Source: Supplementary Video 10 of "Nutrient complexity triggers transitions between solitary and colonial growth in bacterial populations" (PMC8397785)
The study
The authors grow the aquatic bacterium Caulobacter crescentus in microfluidic chambers on either the polysaccharide xylan or its monomer, the sugar xylose, and follow the growth, position and movement of single cells by time-lapse microscopy. Division in this species gives one sessile stalked cell and one motile, flagellated swarmer cell.

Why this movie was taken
It is one of a set in which the carbon source is changed during growth. Here one chamber is fed first with xylose and then with xylan; the label at top left gives the time in hours and the current carbon source. Cells are strain CB15 with constitutively expressed mKate2, shown in false-colour magenta, which marks the cells and does not report nutrient or enzyme activity. Single panel. Chambers are 60 × 60 µm and 0.56 µm high, so cells lie in a monolayer; nutrients enter by diffusion, and cells meet the new medium about 20 min after a switch. Images every 8 min, 30 °C; printed clock 0 to 6 h. No scale bar is seen in the first and last frames.

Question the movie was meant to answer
Does the number, spacing or arrangement of the cells change after the carbon source is switched, and if so how and when?

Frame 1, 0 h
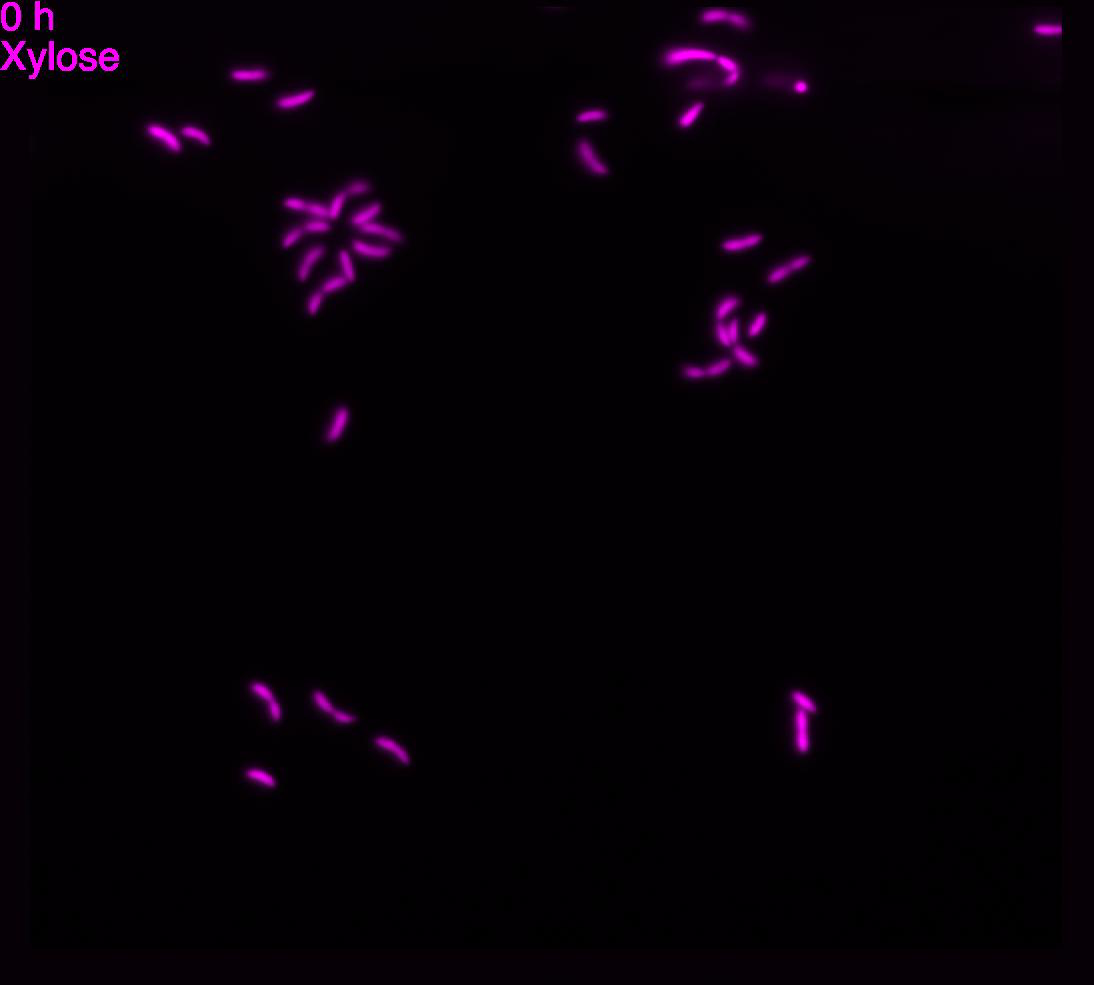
Caulobacter crescentus is a curved aquatic bacterium whose division is asymmetric: one daughter keeps a stalk and can stay anchored by an adhesive holdfast, while the other swims off with a flagellum and must later grow its own stalk before dividing. The choice between staying and leaving therefore sets the spacing of the population. Xylose can be imported directly, so a neighbour is mainly a competitor. Xylan must first be cut by xylanases, and fragments released outside a cell could feed those nearby. The switch tests whether this change in food alters how many cells stay, and how close together.

On xylose, the population is sparse and actively cycling. Roughly forty bodies occupy the chamber: a rosette, a loose right-hand group, four spaced cells at lower left, a tight knot of two cells at lower right, and scattered singles and pairs, with most of the surface empty. Several cells are pinched near the middle, so they are predivisional and the sugar is probably supporting growth. In the rosette about ten cells radiate around an empty centre; in other work such rosettes are stalked cells joined at a common core by holdfasts [PMC7568532], but stalks are too thin to be seen with mKate2, so that attachment is inferred here. One unusually long, curved cell near the upper edge, a little over 5 µm, is already pinched at its bend, so it is late in its cycle rather than unable to divide. A single frame cannot tell swimmers from attached cells.

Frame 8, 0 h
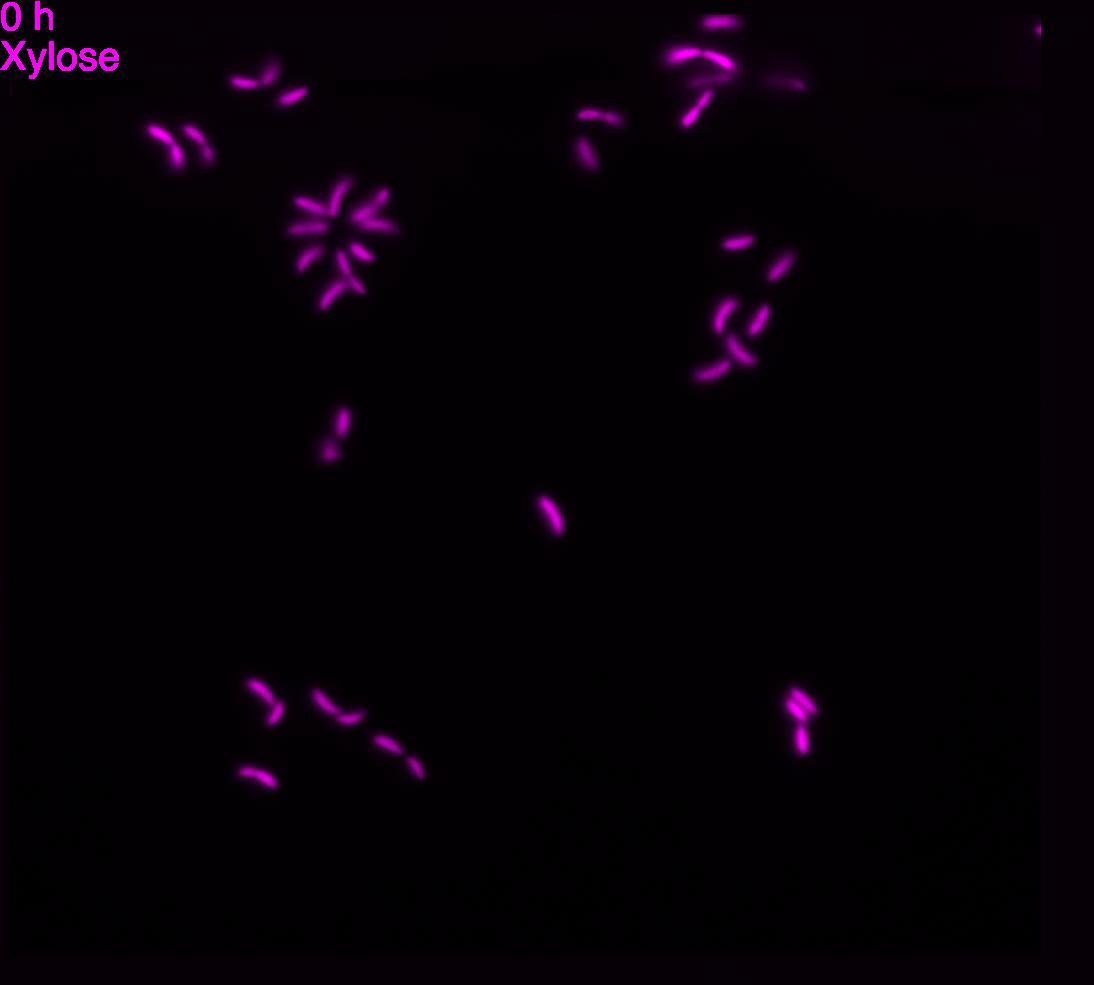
On xylose, the population is dividing but not filling the chamber, because many new daughters leave soon after they form. Outer bodies go from the rosette, from the right-hand group and from the pair near the middle of the upper half, while their inner partners stay. This fits outward-facing swarmers swimming off from attached stalked mothers, and the rosette's persistent inner ring strengthens the inference of shared holdfasts. The overlong cell is one of these exporters: it sheds its outer part within about 16 min, regrows, and is pinched again by the end. Below the rosette, a single cell has elongated and pinched; its outer half is now blurred, probably because that daughter is moving.

Two places keep their daughters even on xylose. In the tight knot at lower right, the half released by the pinched lower cell stays and swings round to lie alongside its upper neighbour, turning an end-to-end arrangement into a side-by-side one. At lower left, the chain's end cell constricts and its outer half remains close by. A bright cell also settles in the open middle of the chamber and stays, but a smaller companion that came with it soon leaves. Total cell cover rises only slightly, yet these local gains already precede xylan.

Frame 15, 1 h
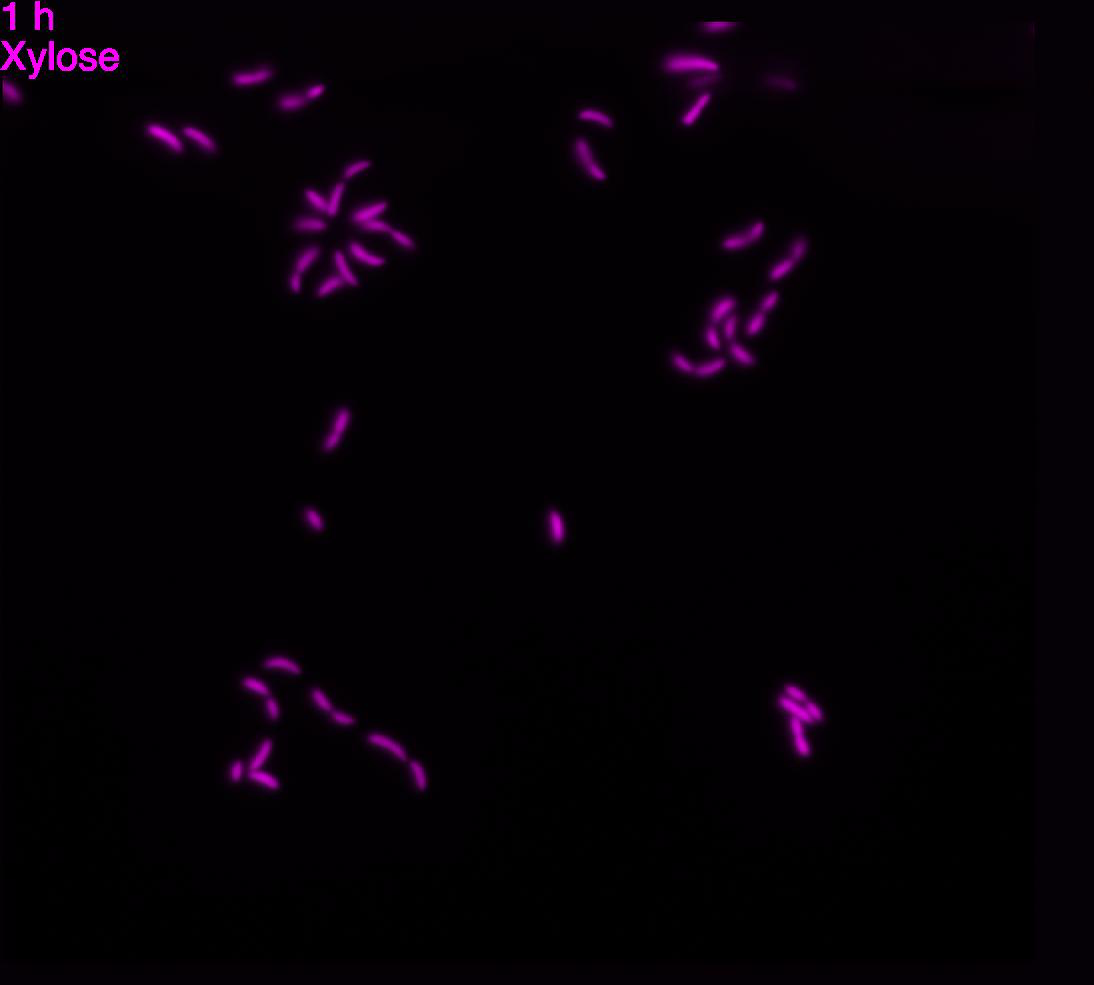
On xylose, the attached cells act as repeat producers of daughters that mostly leave. The cell below the rosette lost its blurred partner early in the interval, then lengthened and is pinched again within the hour, so a stalked mother probably re-enters the cycle directly, without a swarmer's delay. The central cell constricted and lost one half; a small cell then paused between these two and could be that swarmer. The overlong cell sheds a second outer half about an hour after the first and is left at little more than 2 µm, an ordinary length.

The lower-left group behaves differently. One pair loses its outer daughter just as a cell appears beside the group and stays, perhaps the same daughter resettling. Another pair's daughter first swings out from its mother, then moves across to the lowest cell and stays at its side. That lowest cell's own small daughter remains, as does the body at the end of the chain. Four founding cells have become about eight, all before any xylan. The lower-right knot also keeps every daughter, rising from three or four bodies to about five. The right-hand group gains bodies too, but mainly because several members are constricting together, and the rosette keeps its inner ring while shedding outer cells. Retention is therefore already under way in two places on xylose, and must be allowed for when judging xylan.

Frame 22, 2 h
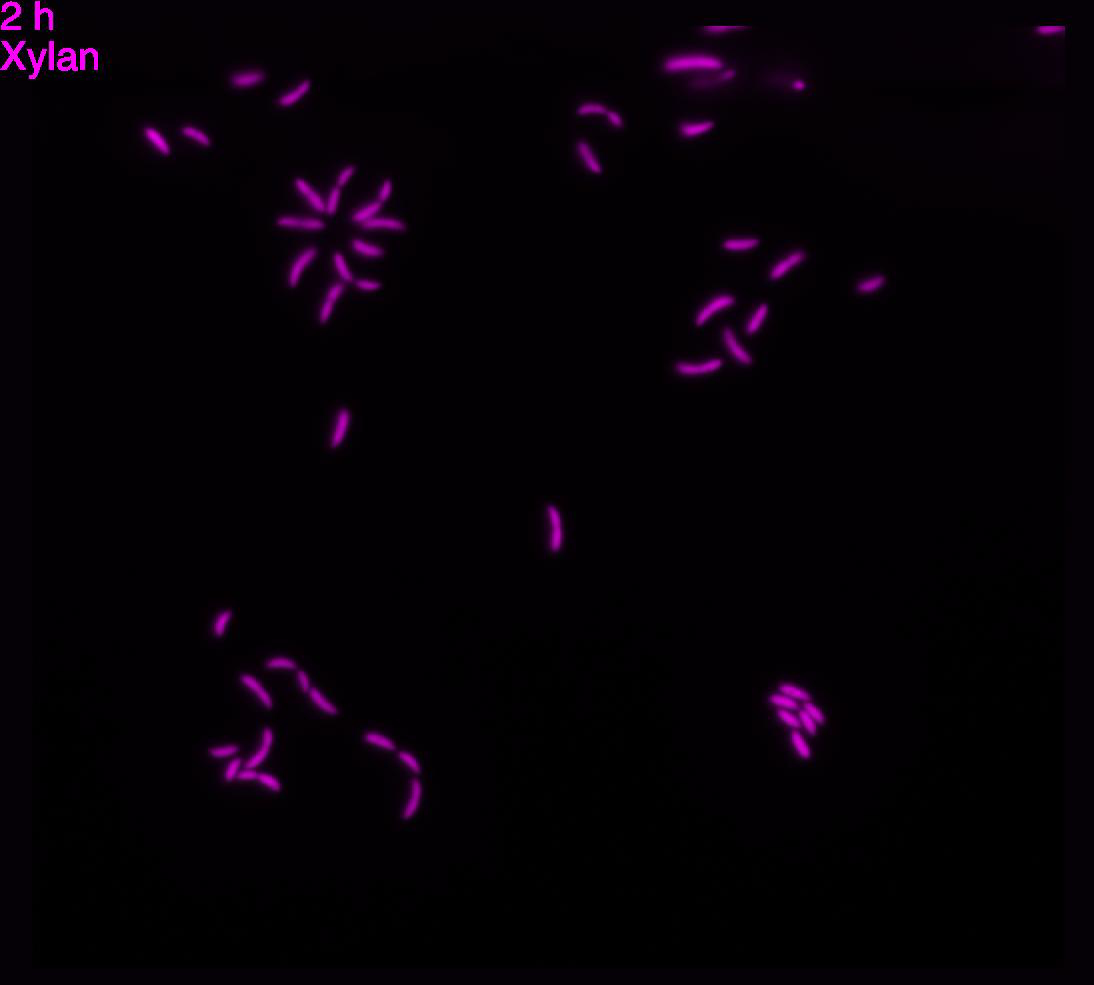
The feed changes to xylan at about 2 h, early in this interval, and new medium takes about 20 min to reach the cells. They therefore spend roughly the first half of the interval on xylose and only about the last 20 min on xylan, with internal reserves as a further cushion. Attached cells continue their cycle: rosette members lengthen and pinch around their empty centre, the lone central cell elongates, and the cell below the rosette sheds its outer half and regrows.

Dispersal has not stopped. The right-hand group loses about half its bodies, mostly around the label change and before xylan could have arrived, leaving six separate, mostly elongating cells; its earlier gain was undivided daughters, not steady local growth. In the lower-left group one daughter is exported past the chain, but another released daughter slides along a neighbour and stops on its far side, and the chain gains a body through division. The compact lower-right cluster goes from about five bodies to six with none lost. New single cells also appear beside the lower-left and right-hand groups. The two groups that retain daughters are those that already did so on xylose, so this is continuity, not yet a response to xylan.

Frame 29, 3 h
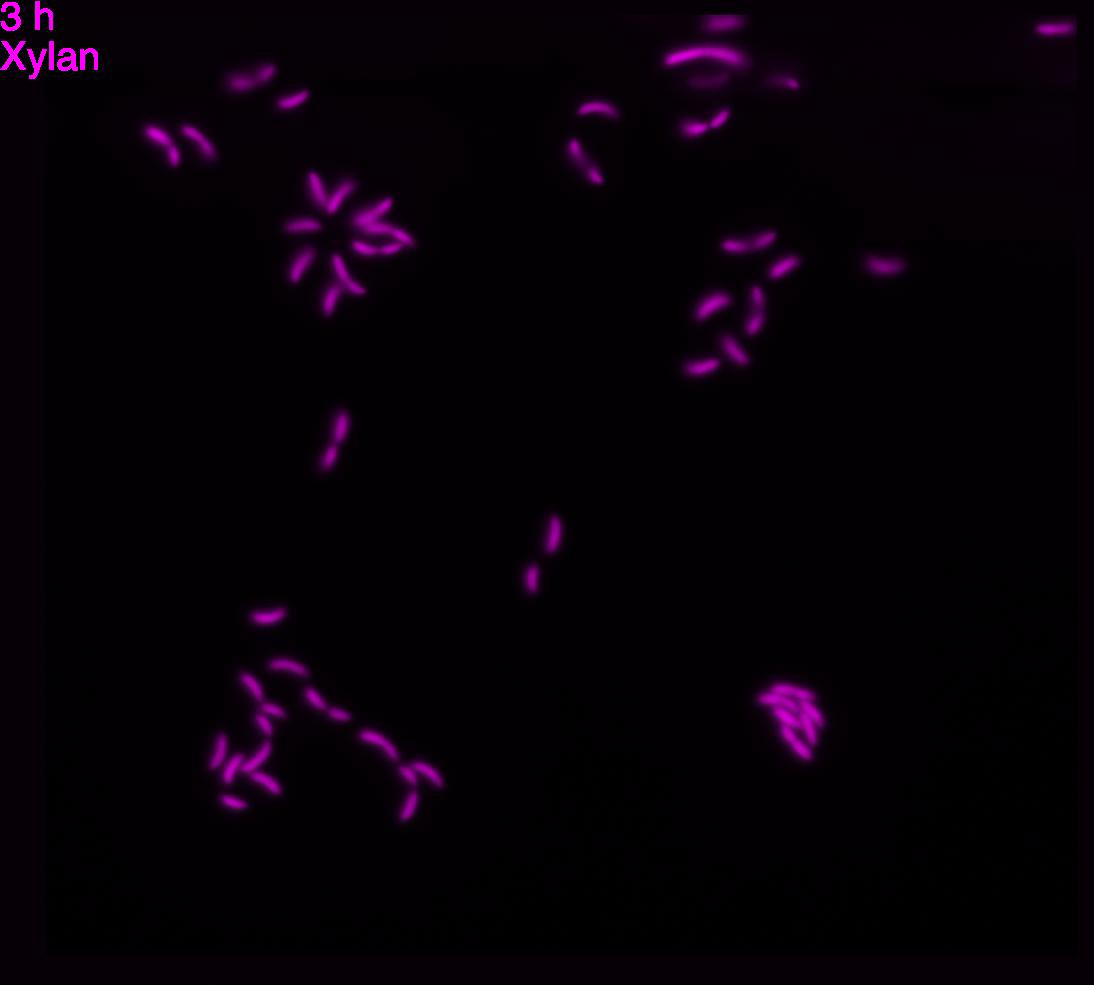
The cells keep growing and dividing after the switch, with no visible arrest. The interval ends about 95 min after the change, over an hour after xylan should have arrived, so they are probably already living on xylan fragments, although reserves could still contribute. The central cell sheds a daughter about 90 min after its previous one, the same pace as on xylose.

Dispersal remains strong in the open groups. At least four rosette cells pinch and shed their outer halves while the inner ring holds, leaving about nine attached cells. Right-hand group members also divide and lose daughters, ending at six main cells. As the central cell loses one half, a faint, gently curved track about 14 µm long runs between it and the rosette in one image only; it is most simply a swimming cell crossing during the exposure, and shows swarmers are still motile on xylan. A short cell later appears beside the central cell, perhaps a returning swarmer, while another brief visitor near the lower-left chain leaves.

Retention continues in two places. The lower-left group gains several bodies, some still next to their mothers. In the compact lower-right cluster, cells lengthen against each other, rise from six bodies to eight or nine, and none is seen to leave. Chance is now a weak explanation, but both groups began retaining daughters on xylose.

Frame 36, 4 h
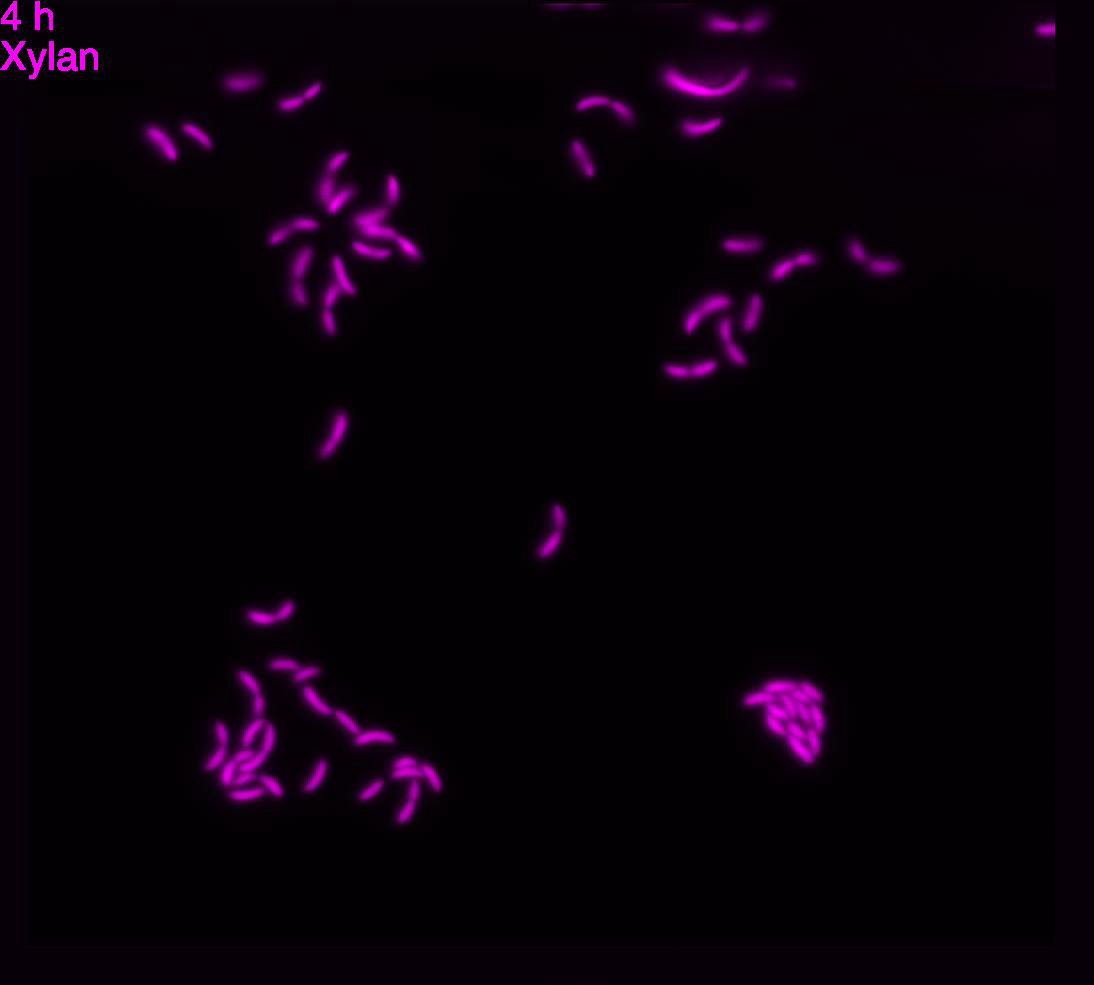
About two hours after xylan reached the chamber, the cells still elongate and constrict, so they are probably living on xylan products; residual xylose is now a weak explanation. The cell below the rosette sheds its outer half at the same 80 to 95 min spacing as on xylose, so the change of food has not visibly slowed the cycle of an attached mother. Growth is shared across the chamber; retention of daughters is not.

The compact lower-right cluster rises from about eight bodies to about thirteen, growing outward with neighbours in contact. The lower-left group gains about eight. Its daughters move a little and stop: one small cell settles in the group's open middle and stays, short cells join its dense side, and another body at the far end of the chain separates but remains nearby. Such short moves suggest that released daughters reattach close to kin.

Open areas still export cells. The central companion leaves, a short visitor nearby shifts position and vanishes, and the overlong cell loses an outer tip. Many rosette cells are pinched again, so their extra bodies are not yet evidence of retention. Patches where cells share xylan fragments could favour staying, but adhesion that was already there on xylose could too.

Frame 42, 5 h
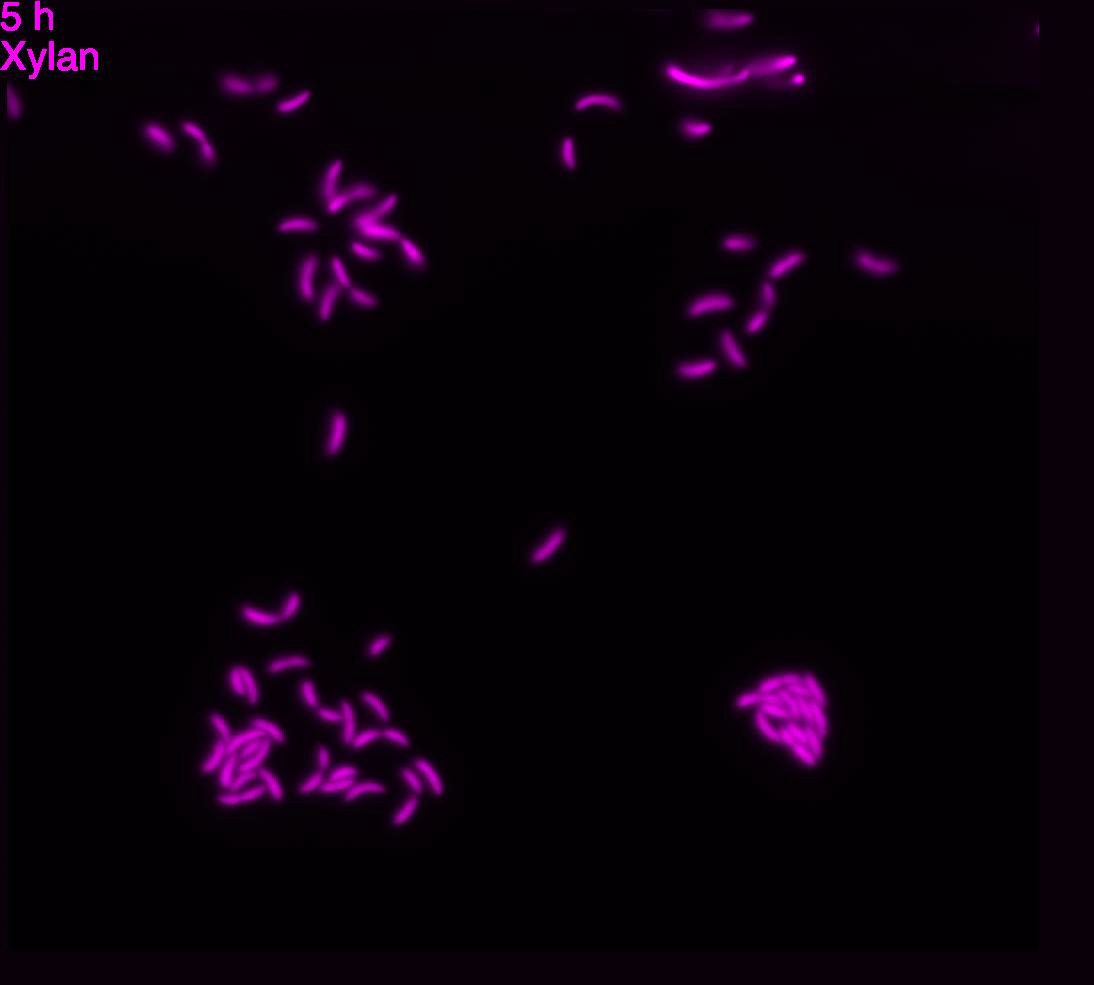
The population shows two behaviours on the same xylan: the lower groups keep most of their daughters, while the others still export them. More than three hours after the switch, continued elongation and constriction point to xylan products as the main food.

In the lower-left group, a pinched cell's daughter swings round and comes to lie against its sister, probably still tethered or newly adhesive. New bodies gather inside the group and along its chain, giving a net gain of several. A short cell also stops just outside it, about when the cell below the rosette sheds a daughter; it could be that swarmer, but no path is seen. The lower-right cluster thickens with no visible loss.

The rosette falls from about sixteen bodies to about twelve, so most of its extra bodies were undivided pairs. One arm, on the side facing the right-hand group, is an exception: it has been pinched for about an hour and a half, yet its outer body is still in place and larger. The right-hand group shrinks too, and the central cell loses its partner. Xylan alone therefore does not impose retention; shared fragments, adhesion or position in the chamber may decide.

